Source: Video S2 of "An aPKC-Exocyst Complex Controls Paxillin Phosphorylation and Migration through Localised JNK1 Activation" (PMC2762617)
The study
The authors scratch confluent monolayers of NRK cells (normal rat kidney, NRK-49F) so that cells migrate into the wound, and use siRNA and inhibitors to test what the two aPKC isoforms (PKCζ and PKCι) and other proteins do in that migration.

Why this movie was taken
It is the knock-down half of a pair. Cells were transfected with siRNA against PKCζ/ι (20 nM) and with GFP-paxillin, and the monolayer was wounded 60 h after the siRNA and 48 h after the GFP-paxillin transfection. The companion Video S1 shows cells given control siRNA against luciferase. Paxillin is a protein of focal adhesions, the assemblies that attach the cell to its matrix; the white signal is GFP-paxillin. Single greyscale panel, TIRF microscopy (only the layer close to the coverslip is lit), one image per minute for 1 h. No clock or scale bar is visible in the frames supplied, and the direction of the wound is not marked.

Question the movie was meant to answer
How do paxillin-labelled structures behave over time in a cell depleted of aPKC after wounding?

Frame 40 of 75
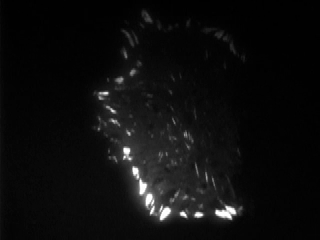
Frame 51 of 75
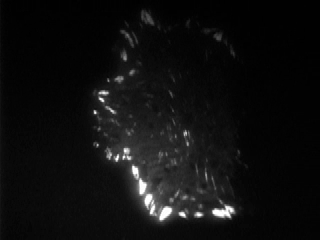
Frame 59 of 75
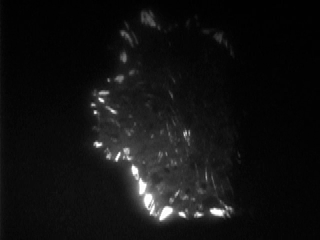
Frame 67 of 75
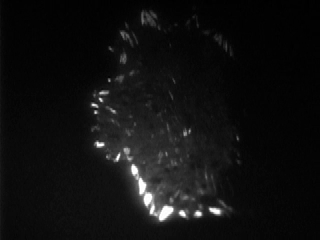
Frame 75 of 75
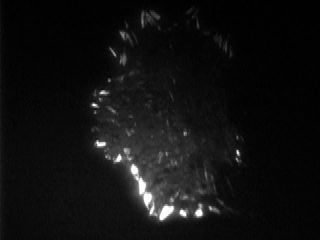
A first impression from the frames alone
Protrusion stops sharply at the row of heavy anchors, and the boundary moves by one anchor when that anchor dissolves. The margin between the projection and the uppermost anchor fills out with small peripheral contacts. It changes from a concave edge to a rounded lobe by the end. The rim along the next heavy anchors gains almost no contacts outside it. The uppermost anchor sits at the boundary and fades only once the lobe's contacts lie beyond it, while its neighbours just past the boundary stay bright. Inference: heavy, loaded adhesions may locally suppress protrusion, so a cell with slow turnover would be held back edge by edge and not only at its rear. Protrusion might then spread by releasing anchors one at a time. The notes describe the handover at one anchor but not this exclusion along the rim.

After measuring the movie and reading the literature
Cell edge overtakes one anchor, then stops
In one cell depleted of atypical PKC, the edge pushed past one of four heavy flank adhesions before that adhesion had dissolved and did not pass the other three; why it stopped there is untested.

The question is whether heavy adhesions hold the cell edge back. It cannot be settled here: it needs one adhesion to be released on purpose, with actin or membrane imaged, in several cells. There is one cell per condition and only paxillin.

What is seen is a lobe on the upper-left flank and, below it, a straight edge with very bright plaques. From frame 30 to the end the edge advances 15-22 pixels beside the lobe and the uppermost plaque, and about 1 pixel along the lower ones. New contacts never appear outside the three lower segments in 19 sampled images. Glow from the plaques does not hide them, since the uppermost site had equal glow and still brightened clearly. So 1 of 4 heavy plaques was passed, and the stop is real.

The order of events does not fit the proposal. The edge passed the uppermost plaque at frames 36-40, when its bright core was as large as its neighbour's (53 against 55-56 pixels). As it later faded, the rows next below moved out by up to 5 pixels and came back, and those beside the lower plaques stayed within about 2. At this single site, dissolution was not needed for passage and did not release the next segment.

Several measurements count against a clean story. The uppermost plaque had already lost ground to its neighbours before it was passed (ratio 1.05 to 0.86), and its lower part more so (1.00 to 0.64). Initial brightness does correlate with lack of advance over the whole film, though unreliably, and not significantly after frame 30. The three unpassed plaques include larger ones, so a size threshold remains possible.

I also withdraw a wider claim, that being overtaken makes adhesions fade. Across the rim, only 2 of 5 overtaken adhesions faded at or after being overtaken, 12 of 19 others faded anyway, and the control gave 0 of 3. The control does show an anchor losing over half its normalised signal with no protrusion outside it.

The most economical reading, about 60% likely, is a local protrusive zone whose limit near row 165 is set by something not visible here. The suppression idea is already published as a model (PMC2829041), and stepwise advance onto new adhesions is described (PMC2535565). The source paper reports large, static adhesions and retained protrusions, with Figures S9, S10 and 7 showing no edge analysis; Figure 6 could not be displayed.

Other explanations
1) Heavy adhesions locally suppress protrusion (first reader), about 15%. For: 3 of 4 heavy plaques were not passed; advance from frame 2 to 75 correlates with initial rim paxillin (rho -0.70 over 19 bands, -0.51 normalised to row cytosol). Limits: bands are autocorrelated, upper-row edge detection fails in places; rho -0.38, p 0.11 for frames 30-75. Against: A1 passed at A2's size; its loss gave no lasting step. A threshold above A1 is not excluded: A3 is larger (86-88 px) and cores are saturated. 2) A contractile actin bundle along the flank pins the edge and the plaques merely mark its ends, about 15%, untested without actin; it is a more specific form of the stop left open in the best explanation. 3) Overtaking drives fading. For: A1 and B1 (2 of 5). Against: 3 of 5 faded earlier, 12 of 19 faded without being overtaken, control 0 of 3. Not supported as a rule. 4) Artefact of halo, saturation, drift or bleaching, about 5%: the A1 site is a positive case under equal halo. 5) Specific to aPKC loss, about 5%: one cell per condition, not testable.

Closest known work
Nearest: PMC2829041 (opened), a model with CHO experiments in which stable adhesions directly antagonise protrusion, an assumption its authors call speculative; stochastic loss of stable adhesions raises velocity. Same: the first reader's idea. Differs: not tested plaque by plaque along an edge. Left as new: only a one-cell description, which does not support the idea. PMC2535565 (opened): the edge advances by forming new paxillin adhesions ahead of older ones; seconds scale, spreading fibroblasts, with actin flow. PMC6686007 (opened): adhesions at protruding edges are smaller and more dynamic than at retracting edges. PMC5034239 (opened): ERC1 interference slows adhesion disassembly and, the authors conclude, impairs protrusion. PMC12718634 (abstract only): enlarged adhesions after CYRI-B loss.

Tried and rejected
My earlier general claim that adhesions fade because they are overtaken, and that the control repeats this, is withdrawn. The automatic test (24 main, 23 or 18 control adhesions) gave 2 of 5 and 0 of 3 (0 of 1) in that order, with 12 of 19 and 15 of 20 (12 of 17) fading without being overtaken. After normalisation control anchors a and b had already fallen (a 13.4 to 8.9, b 13.0 to 10.3 from frame 61 to 66) before or as contacts appeared outside at frames 66-69. The test is crude: a 5 px gain is coarse, upper main rows are dim, the control edge is noisy. Halo and drift/flicker were rejected as causes of the boundary. The whole-rim correlation is unreliable.

